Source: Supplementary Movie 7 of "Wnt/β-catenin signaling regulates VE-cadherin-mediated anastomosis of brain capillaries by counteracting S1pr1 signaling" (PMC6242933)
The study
The authors film the growth of hindbrain capillaries (central arteries, CtAs) in living zebrafish embryos and test what Wnt signalling does at different stages, using drugs, inducible transgenes and mutants. CtAs sprout from two bilateral vessels, the primordial hindbrain channels (PHBCs); the basilar artery (BA) is another vessel of this region.

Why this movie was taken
It is the drug-treated case, filmed for comparison with a DMSO control movie. One embryo was given the Wnt signalling inhibitor IWR-1 from 29 hours post fertilization (hpf). Tg(fli1a:lifeact-GFP) labels the actin cytoskeleton of endothelial cells, shown in greyscale (brighter = more signal). Single panel, dorsal view, anterior to the left. Confocal stacks every 15 min, starting at around 32 hpf; 48 frames. The scale bar label is small and appears to read 20 µm; the printed clock is too small and cut off to read reliably. Individual vessels are not labelled in the frames.

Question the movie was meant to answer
How do the brain capillary sprouts and their contacts with other vessels behave over time when Wnt signalling is inhibited?

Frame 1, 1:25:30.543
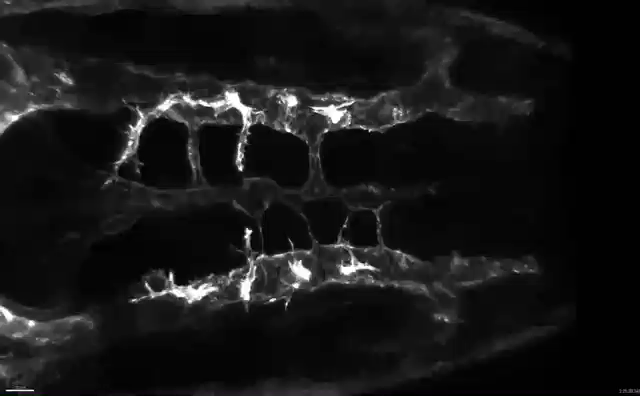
Hindbrain vascularization is just beginning: the two PHBCs run along either side of the hindbrain, with a fainter midline vessel, most likely the BA, between them. Normally, endothelial tip cells leave the PHBC walls, extend actin-rich filopodia and enter the neural tissue as CtAs. They then contact the BA or other CtAs, and stable contacts can become perfused tubes. In other work, neural Wnt7 ligands promote this invasion through Gpr124, Reck and β-catenin, and IWR-1 blocks brain vessel formation in a dose-dependent way (PMC4456509). IWR-1 stabilizes Axin, so β-catenin is degraded; added at 29 hpf, about three hours before filming, it tests what sprouts and their contacts still need from this pathway.

The endothelium has clearly begun sprouting despite the drug. Two long sprouts have left one PHBC: an anterior one that arches forward and medially, and a second, covered in short filopodia, that ends short of the midline. Compact cells with intense lifeact-GFP sit on both PHBCs, probably emerging tip cells, and one already sends a thin process medially. On the side of the long sprouts, two dimmer bridges with paired walls appear to join PHBC and midline vessel, suggesting lumens; they are probably the early PHBC–BA connections, which form between 28 and 32 hpf even without Gpr124 (PMC4456509), rather than CtAs. The opposite side has mostly thread-like bridges and a shorter sprout. Because depth seems flattened here, apparent contacts may be crossings, and one frame cannot show whether they are forming or retracting.

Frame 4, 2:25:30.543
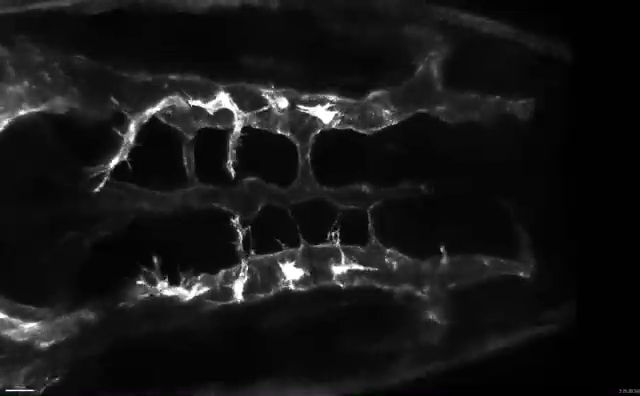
Tip cells are still active under IWR-1, so the drug has not stopped actin-driven migration in sprouts that had already left the PHBCs. The clearest gain is on the side with thread-like bridges: its short sprout first forks at the tip, then lengthens by 8–10 µm into a filopodia-studded process reaching the BA region, close to a fine process from the midline vessel. The opposite sprout gains only about 4 µm and ends beside the BA. The anterior arched sprout thickens its medial branch and fans out filopodia, but once the embryo's slow forward drift is allowed for, its leading tip has hardly moved. Actin polymerization in filopodia probably probes for a path and a partner, but no approach proves a junction.

Most compact bright cells on both PHBCs only change shape. The exception is the most posterior one on the thread-bearing side: the thin process above it, which had nearly spanned to the BA, pulls back and becomes a branched tip bristling with filopodia, so this cell is already sprouting. The others may have been slowed by Wnt inhibition, or simply be at an earlier stage; the control is needed to decide. The two paired-wall bridges persist over these 45 minutes.

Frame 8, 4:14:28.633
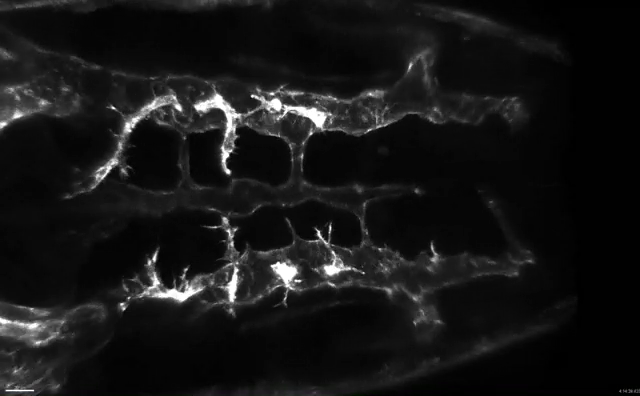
Tip cells remain actin-rich and motile under IWR-1, but sprouts near the BA are probing while anterior ones still grow, so motility and net growth are coming apart. The anterior arched sprout extends about another 15–20 µm forward along the midline, and on the other PHBC the anterior cell cluster raises a robust medial prong by roughly 10 µm. The second sprout beside the arched one holds its length, still stopping short of the BA, and the opposite sprout renews side filopodia beside the BA without clearly fusing.

The thread-like bridges are less stable than the paired-wall ones. The middle thread fades near the BA and shortens to a stub on the PHBC; a new protrusion then regrows from that stub without reaching the BA. The most posterior thread and both paired-wall links persist. Threads probably lack flow and mature junctions; whether Wnt inhibition destabilizes them needs the control.

The compact cells are also extending: two on one PHBC reach along it and appear to touch, perhaps linking into a chain. Opposite them, one cell sends a process away from the midline, and its posterior neighbour keeps a forked, filopodia-tipped process pointing toward the BA.

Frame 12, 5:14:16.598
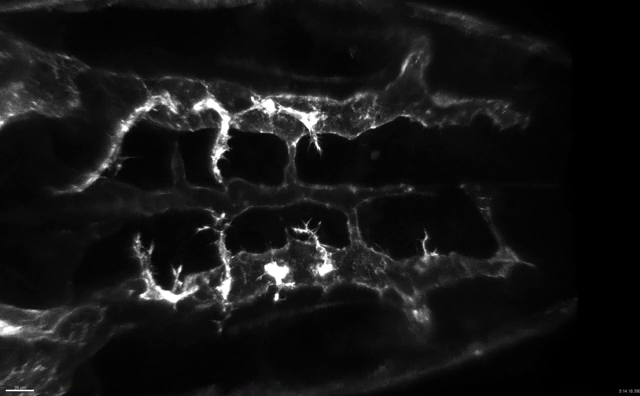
New sprouting continues while part of the early PHBC–BA plumbing comes apart. The anterior paired-wall bridge dims and narrows at its PHBC end until only a tapered stub remains on the BA, so the earlier view of both paired-wall links as stable no longer holds. Its neighbour also pinches near the PHBC, while on the other side the link that began as the most posterior thread widens into a paired-wall tube, probably opening a lumen. In the zebrafish midbrain, low-flow links are pruned as flow shifts (PMC3419171), so this may be normal remodelling rather than a Wnt effect; flow is not visible here. The protrusion that had regrown from the middle thread's stub fails too, shrinking back to a short spike.

The compact cells were delayed, not blocked: one on the chain sends a filopodia-tipped sprout about 15–20 µm toward the midline, and the posterior one opposite lengthens its branched sprout. The neighbour's lateral process extends and then retracts, a failed probe. Farther back on the same PHBC, behind the newly widened link, a separate new sprout rises about 20 µm. The second sprout now reaches the BA edge with a fine tip, and the opposite sprout keeps branching there, but neither shows a continuous lumen.

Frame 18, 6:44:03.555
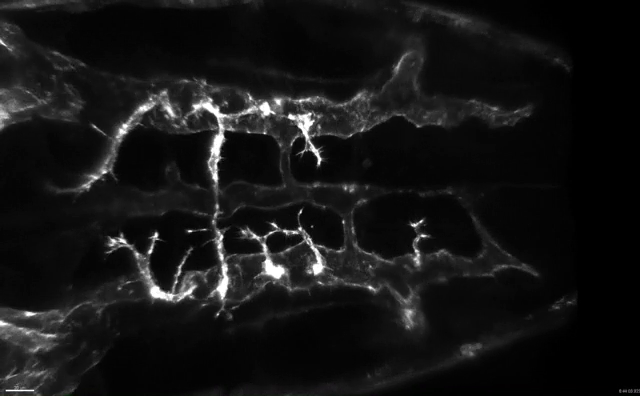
Two sprouts from opposite PHBCs have now apparently met at the midline, so Wnt inhibition at this stage has not blocked contact between tip cells. The second sprout and its opposite number first extend fine processes over the BA, and the gap then closes into a thin actin-rich strand that persists and thickens. The second sprout also loses most of its side filopodia, as tip cells often do after anastomosis. The partner could be the other sprout, the BA or both, and no lumen is visible.

The last compact cell switches direction: its lateral process withdraws, then a medial sprout emerges, branches and appears to touch the branch of its posterior neighbour. The anterior cluster's sprout on the same PHBC also lengthens and forks, while the arched sprout across the midline stalls. The new posterior sprout branches at its tip but has no partner yet.

The pruned bridge shrinks to a rounded remnant on the BA. Its neighbour reopened soon after pinching and keeps paired walls, so that narrowing was not the start of pruning.

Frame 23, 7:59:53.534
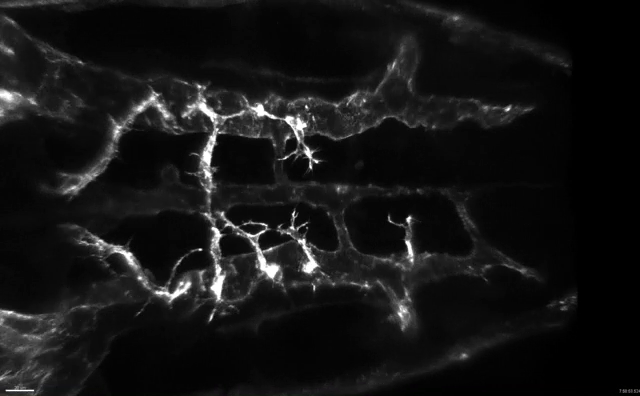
Under IWR-1 the sprouts still find partners, but contacts vary in how long they last. The compact-cell sprout next to the joined pair sends fine branches forward onto that sprout near the BA; they consolidate into a thicker strand that persists. By contrast, a thin process from the base of the anterior forked sprout arches back, appears to touch the joined sprout for at least half an hour, then ends just short of it. The link between the two neighbouring compact-cell sprouts also thins and looks nearly broken. Failed contacts probably lack enough adhesion or junctional actin, but only the control can implicate Wnt.

The anterior forked sprout resolves its fork: the medial prong retracts while the other advances roughly 30 µm forward, as when one leading protrusion wins.

The midline strand persists without a visible lumen, and side filopodia return near it, which weakens my earlier reading that their loss marked completed anastomosis. The paired-wall links hold.

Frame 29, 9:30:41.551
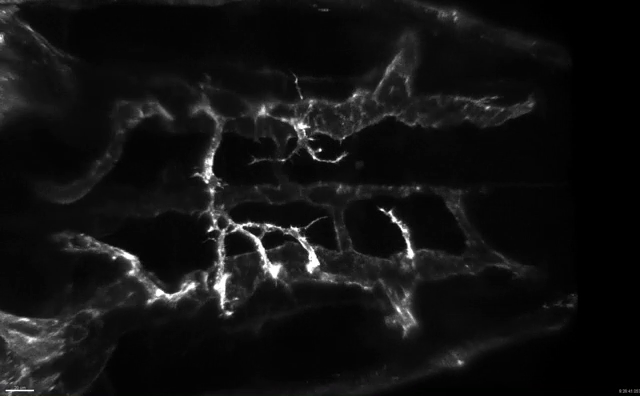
The main event is a lumen opening without a visible partner. The anterior arched sprout, still a ragged solid-looking cord about 7 µm wide, turns within one 15-minute step into a smooth, blunt tube about 13 µm wide with paired walls around a dimmer core, and its filopodia disappear. Blood pressure from the PHBC could inflate it, or pockets inside it could have fused. Under IWR-1 the endothelium can therefore still open a wide sprout. The tube then dims abruptly with its surroundings, a focus or depth effect that comes after the change of shape. Dark pockets also open between bright walls in the anterior forked sprout, possibly the same process.

The joined sprouts stay thin. The link between the two neighbouring compact-cell sprouts, which had looked nearly broken, becomes a thick actin-rich strand, so that thinning was not a failed contact. With the joined sprout they form a chain beside the BA, probably stiffened by junctional actin, though no continuous lumen shows. The posterior member withdraws its medial prong and sends a fine process toward the paired-wall link behind it. The arched process that briefly touched the joined sprout retracts completely.

Exploration continues elsewhere: the opposite chain's sprout sends two long branches in opposite directions, parallel to the BA and short of it, while the new posterior sprout loses its fork and lengthens toward the BA. The pruned remnant fades to a faint bump on the BA and its neighbouring bridge fades too, but the dimming prevents a firm call on renewed pruning.

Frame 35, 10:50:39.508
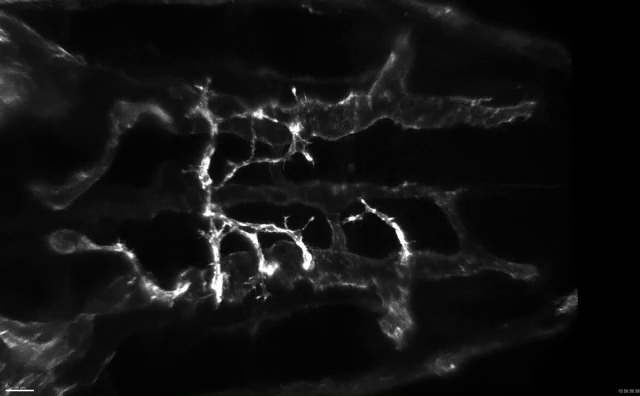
Under IWR-1, the sprouts still seek and make contacts. On the less-connected PHBC, the chain's sprout commits to its anterior branch: it turns medially, lengthens abruptly and ends almost at the joined sprout beside the BA, while its posterior branch retracts to a short prong. A thin process from the neighbouring chain cell grows down onto that anterior branch and appears to close a small loop.

On the other side, the posterior sprout forks, then sends a new prong up to the nearby paired-wall link, which keeps both walls. The fading bridge on the less-connected side is a different vessel, and it does not recover: its shaft weakens further, so it may still be regressing. Across the chain beside the BA, the consolidated strand now shows parallel edges, perhaps an early lumen or two apposed processes.

The anterior forked sprout stops exploring: its ragged tip smooths into a hollow-looking bulb on a narrow stalk. A blind, dilating lumen or a rounding, stalled tip cell would both fit, but the arched sprout beside it, still a blunt tube, makes the lumen more likely. Meanwhile, one joined compact cell sprouts short lateral filopodia from its base, so contact has not silenced its protrusive activity.

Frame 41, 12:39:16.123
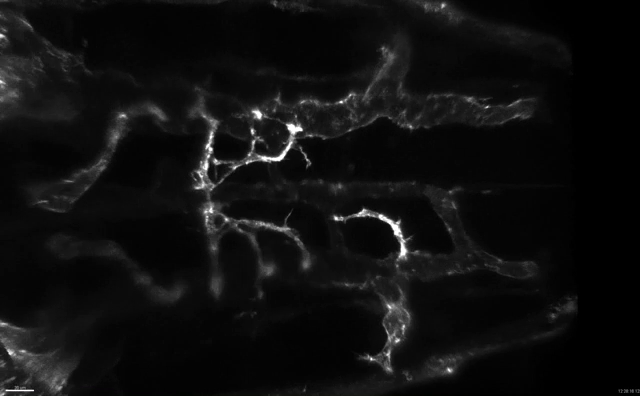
Under IWR-1, the sprouts on the less-connected PHBC now join the network, so late-starting cells can still make contacts that last. The chain sprout's anterior branch closes its last gap onto the joined sprout beside the BA and holds there for over an hour. A prong from that branch then reaches the same sprout more laterally, apparently adding a second, weaker attachment, and a fine cross-strut helps enclose a small triangle. The neighbouring cell's loop-closing process also persists and thickens. Such redundant links could later be lumenized or pruned; none shows a continuous lumen.

The arched anterior sprout, by contrast, stays a wide tube of about 13 µm, and bright actin bars appear at its blunt tip, so its front is still active although no partner is visible. On the other side, the posterior sprout loses its fork and arches smoothly to the nearby paired-wall link, while that link fades almost away. The surrounding PHBC, the chain's bases and the bulb-tipped sprout dim in the same steps, so depth rather than pruning probably explains the loss. The most posterior link stays sharp and widens, consistent with lumen expansion. From the same PHBC, a lateral vessel advances about 15–20 µm away from the midline with a forked tip, so endothelial migration outside the CtAs also continues.

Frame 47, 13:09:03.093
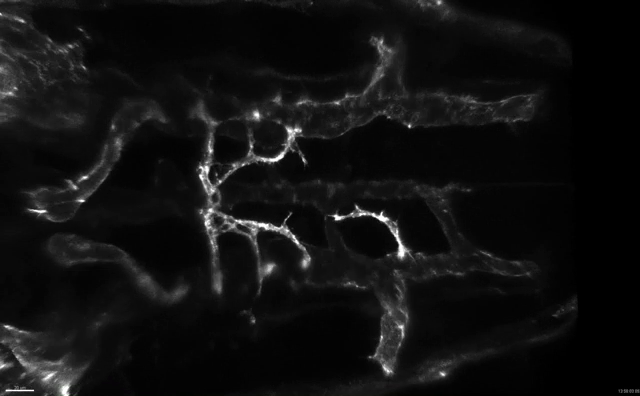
Under IWR-1, a contact between sprouts is now maturing, slowly. The single midline strand joining sprouts from opposite PHBCs opens along one side into a small ring about 7 µm across, roughly seven hours after the strand first closed, and the adjoining end of one sprout shows paired walls. In other zebrafish vessels, contacting tip cells form a junctional ring around apical membrane that becomes a luminal pocket (PMC8380458). That fits here, but two processes lying side by side, or the wall of the BA below, would look similar. Several pockets also open along the chain beside the BA, where cells are probably rearranging or forming separate lumens; no continuous channel shows.

Redundant attachments are being sorted. On the opposite PHBC, the sprout's second attachment thins to a faint arch and the triangle's inner strut breaks up, while the loop-closing process persists. A compact cell on the joined side also extends a fine lateral process and mostly withdraws it.

The lateral vessel resolves its fork and broadens into a blunt tube without advancing, suggesting lumen expansion overtakes migration. The faint paired-wall link remains, and the bulb-tipped sprout reappears with a broader stalk, so their earlier dimming was largely depth.

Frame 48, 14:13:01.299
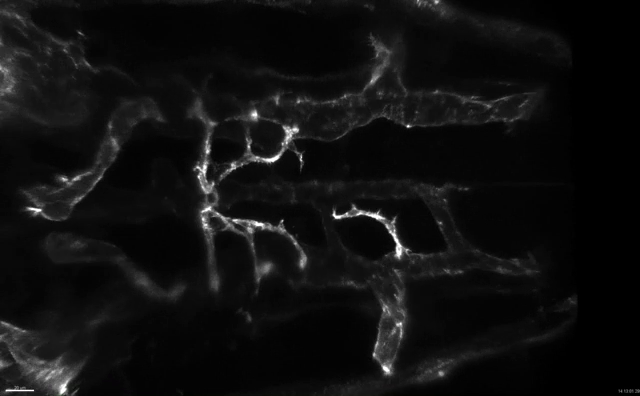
In this last 15-minute step the network remodels more than it grows, with some contacts holding and others loosening. The midline ring joining opposite sprouts persists with dimmer walls, while the numerous small pockets in the chain beside the BA give way to fewer, longer ones. Coalescing lumens would explain this, as would cells rearranging around open gaps. About eight hours after the midline strand closed, no continuous channel is resolved through it.

Other links weaken. The opposite PHBC's anterior branch, after almost three hours of contact, thins where it meets the joined sprout and appears to end just short of it; a single frame cannot tell a lasting break from a brief one. The posterior sprout pulls its tip a few micrometres back from the faint paired-wall link and hooks toward the BA, still bearing filopodia, so that contact probably never matured. Only the control can tie this instability to Wnt.

The chain's medial filopodium shortens to a stub. The lateral vessel, which had already stopped advancing, shows sharper parallel walls, and the arched anterior sprout stays wide and blunt, both consistent with established lumens.

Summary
Brain capillaries form when endothelial tip cells leave the PHBCs, probe with actin-rich filopodia, attach to a vessel or another sprout, and open a lumen. (Times follow the frame clock at 15 min per frame, so the first frame is 2:25 and frame 47 is 13:58.) With IWR-1 present from 29 hpf, sprouts were already out at 2:25, and most late-starting compact cells extended medially between 5:14 and 6:44. The early PHBC–BA links remodelled: the anterior paired-wall link shrank to a stub by 5:14 and a faint bump later, while the most posterior thread became a tube. By 6:44, sprouts from opposite PHBCs had apparently met over the BA. Neighbouring sprouts joined them on one side from about 7:30 and on the other by 11:15. At about 8:45 the anterior arched sprout opened within 15 minutes into a wide tube with no visible partner. The midline strand opened into a ring only at about 13:15, seven hours after it closed. Other contacts loosened: an arched probe by 8:00, a redundant attachment by 13:58 and an anterior branch at 14:13. No continuous lumen is resolved through the joined sprouts.

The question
Under IWR-1, sprouts still migrate, renew filopodia and touch partners, but contact is not converted into an open tube. The DMSO movie makes the contrast clear. There, the first neighbouring pair became a wide loop about one to two hours after touching, a later pair took nearly five hours, and several lumenized loops stood by the end; the authors report under two hours on average. Here the midline strand had only a ring after about eight hours, and the chain beside the BA, joined for more than six, had only separate pockets. The fault therefore lies after contact, in stabilizing it or opening a lumen across it, and not in motility. In the authors' movie with an endothelial Wnt block (dnTcf), a joined pair eventually became a tube, which suggests delay more than absolute failure. These are single embryos; lifeact-GFP shows neither junctions nor flow, and depth complicates apparent contacts.

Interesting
First, sprouts could open wide without a visible partner while joined sprouts could not: the arched sprout went from about 7 to 13 µm across in one frame interval, and the lateral vessel became a broad tube. Anterior sprouts in the DMSO embryo also became hollow with no partner in view, so this is probably normal. Wnt loss may spare lumen inflation and hinder the junctional step that joins two sprouts. I am confident of the shapes, moderately of the lumen, since partners could lie out of focus. Inject a fluorescent tracer, and stop the heartbeat.

Second, neighbouring sprouts fuse into loops in DMSO too, so side-to-side contact is the normal plan. What differs is that here they form many thin, redundant links, some later dropped, instead of one tube. Weak junctional adhesion could prolong searching. Image VE-cadherin and ZO-1 reporters with lifeact, scoring contact lifetimes and time to lumen in control and treated embryos.

Third, losing a PHBC–BA link is probably not a Wnt effect. In the DMSO embryo a similar paired-wall link shrank to an isolated oval remnant within about two hours of filming. Low-flow pruning, known in the midbrain (PMC3419171), would explain both. Tracking red cells through these links in both conditions would test it.

